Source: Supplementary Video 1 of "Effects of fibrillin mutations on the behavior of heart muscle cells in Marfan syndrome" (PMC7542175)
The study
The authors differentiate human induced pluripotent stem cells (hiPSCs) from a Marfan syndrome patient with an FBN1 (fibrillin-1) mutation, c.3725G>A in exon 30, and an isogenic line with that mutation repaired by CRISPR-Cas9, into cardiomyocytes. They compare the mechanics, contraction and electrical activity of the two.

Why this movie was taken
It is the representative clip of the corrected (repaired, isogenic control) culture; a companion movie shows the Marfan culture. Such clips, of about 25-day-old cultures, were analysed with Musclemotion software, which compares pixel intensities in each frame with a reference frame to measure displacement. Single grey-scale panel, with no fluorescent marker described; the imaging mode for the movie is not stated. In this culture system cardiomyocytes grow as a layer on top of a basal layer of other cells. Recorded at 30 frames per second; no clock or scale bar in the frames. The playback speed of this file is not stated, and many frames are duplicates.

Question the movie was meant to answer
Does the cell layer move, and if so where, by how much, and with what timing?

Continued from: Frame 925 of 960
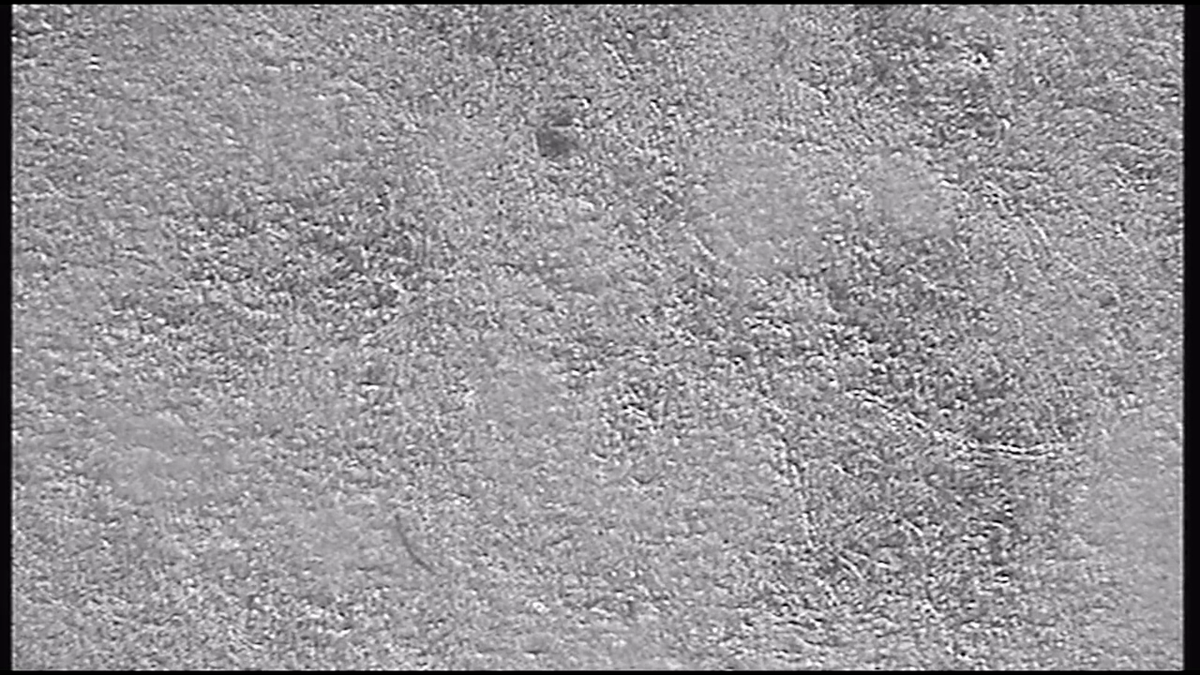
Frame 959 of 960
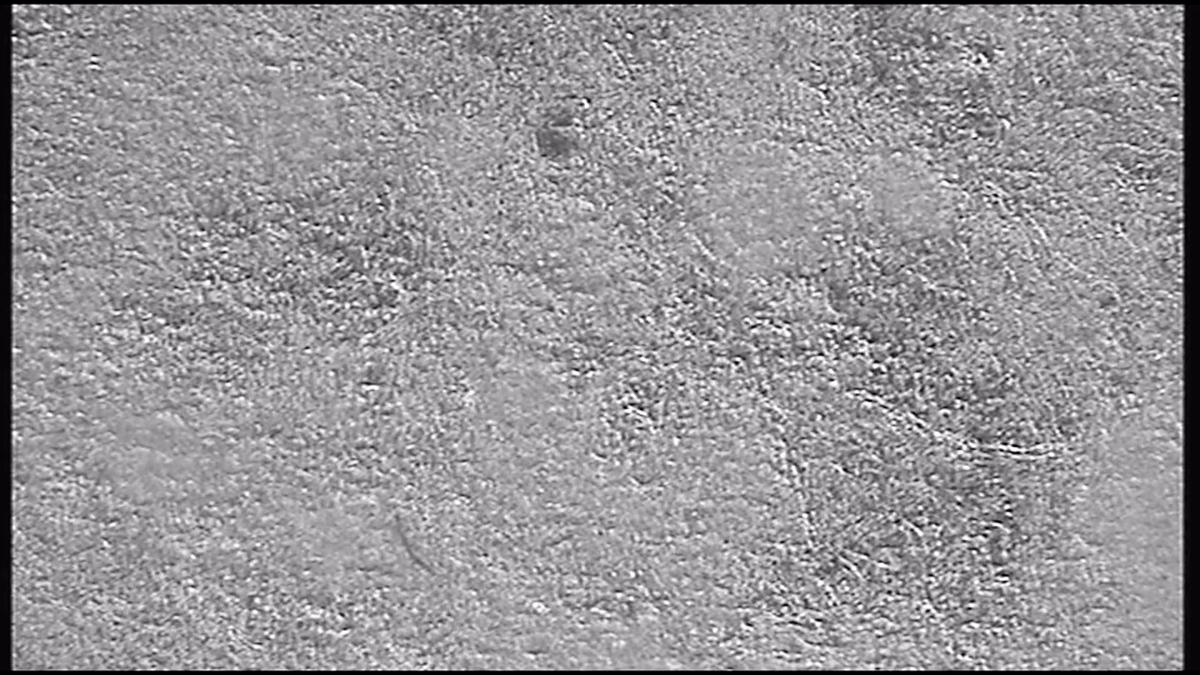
The cardiomyocytes stay relaxed to the end of the movie, with no extra beat or late twitch. The curved ridges, the strands above them and the border of the smooth area keep their resting positions, so relaxation was already complete and the cells are probably in diastole, nearing threshold. The next beat is due near frame 965, just after the end, so quiet at frame 959 is what the rhythm predicts.

The repaired sheet therefore beats 14 times, briefly and reversibly, every 64 frames at first and every 68 later, and rests for most of each cycle. The whole layer takes part, most strongly where tissue converges on the smooth-dense border. Across the movie the resting pattern has shifted by less than 0.1% of the field width, nearly equally everywhere, so it is probably slow movement of the dish or stage and not lasting shortening. The displacement has no scale here, and whether fibrillin repair shapes it needs the Marfan comparison.

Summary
The repaired cardiomyocytes beat as a mechanically linked sheet. Pacemaker-like cells probably trigger calcium-driven cross-bridge pulling; calcium removal then lets strained cells, basal layer and matrix recoil. The movie shows only the motion. There are 14 contractions, with peaks near frames 35, 99, 163, 227, 291, 357, 423, 489, 557, 625, 693, 761, 829 and 897, all of nearly equal size. In each, tissue converges on the border between the smooth area and the dense region: smooth-area cells and the granular strip beside the border move toward it, and the curved ridges flatten and shift toward it from the other side. Distant cells move too. Shortening takes about 0.13 second, half the excursion lasts about 0.27 second, and recoil is mostly done within about half a second if playback is real time. The cells rest for most of each cycle, without contracture or aftercontraction. Intervals lengthen from about 64 to 68 frames, roughly 28 to 26 beats per minute. The cells are still resting at frame 959.

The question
This movie answers most of it. The layer moves, reversibly, 14 times, across nearly the whole field. Typical displacement is about 0.2 to 0.25% of the field width; the granular strip by the border (near frames 35, 557 and 897) moves farthest of the places followed, about 0.7%, and the smooth area and the far side of the sheet nearly as far. The ridges move about a third to half as far, and the lower part of the dense region hardly at all. There is no scale bar, so these are not lengths. Between beats (for example frames 609 and 789) the sheet is still, apart from a slow, nearly uniform shift of under 0.1% of the field width over the movie, probably of the dish or stage. Timing in frames is good to about two frames; the fast upstroke is poorly sampled, since rates above 70 frames per second are recommended for it [PMC5805275]. In the companion Marfan clip the sheet beats about every 54 frames, with roughly half the typical displacement and a slower, stepped rise. One clip of each culture, with unstated magnification, cannot assign these differences to FBN1.

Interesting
The beat interval lengthens by about 6%, gradually, while contraction size and duration stay the same. The Marfan clip shows no such trend, so a shared timing fault in the files is unlikely. Cooling, a changing medium or pacemaker drift could explain it. I am confident of the frame counts, less so of the cause. Longer timestamped recordings at controlled temperature would test it.

One patch, beyond the fine strands, moves about 2 frames (0.07 second) later than the rest in beat after beat. Beside the dense region its cells are first drawn slightly toward that region and then move the other way. Delayed conduction followed by local shortening is a likely explanation; slower local mechanics is another. My confidence is high for the delay and low for the cause. Voltage or calcium imaging of the same field would decide.

Recoil differs from place to place: the ridges return almost fully within about 0.2 second, whereas the strip by the border keeps a small residue that fades over about a further half second. Uniformly slow calcium removal would not explain the difference, so local drag, attachment or cell relaxation probably contributes. High-speed imaging with a calcium indicator on softer or stiffer substrates, then troponin, fibrillin-1 and collagen staining of the same field, would help separate these and show what the ridges are.

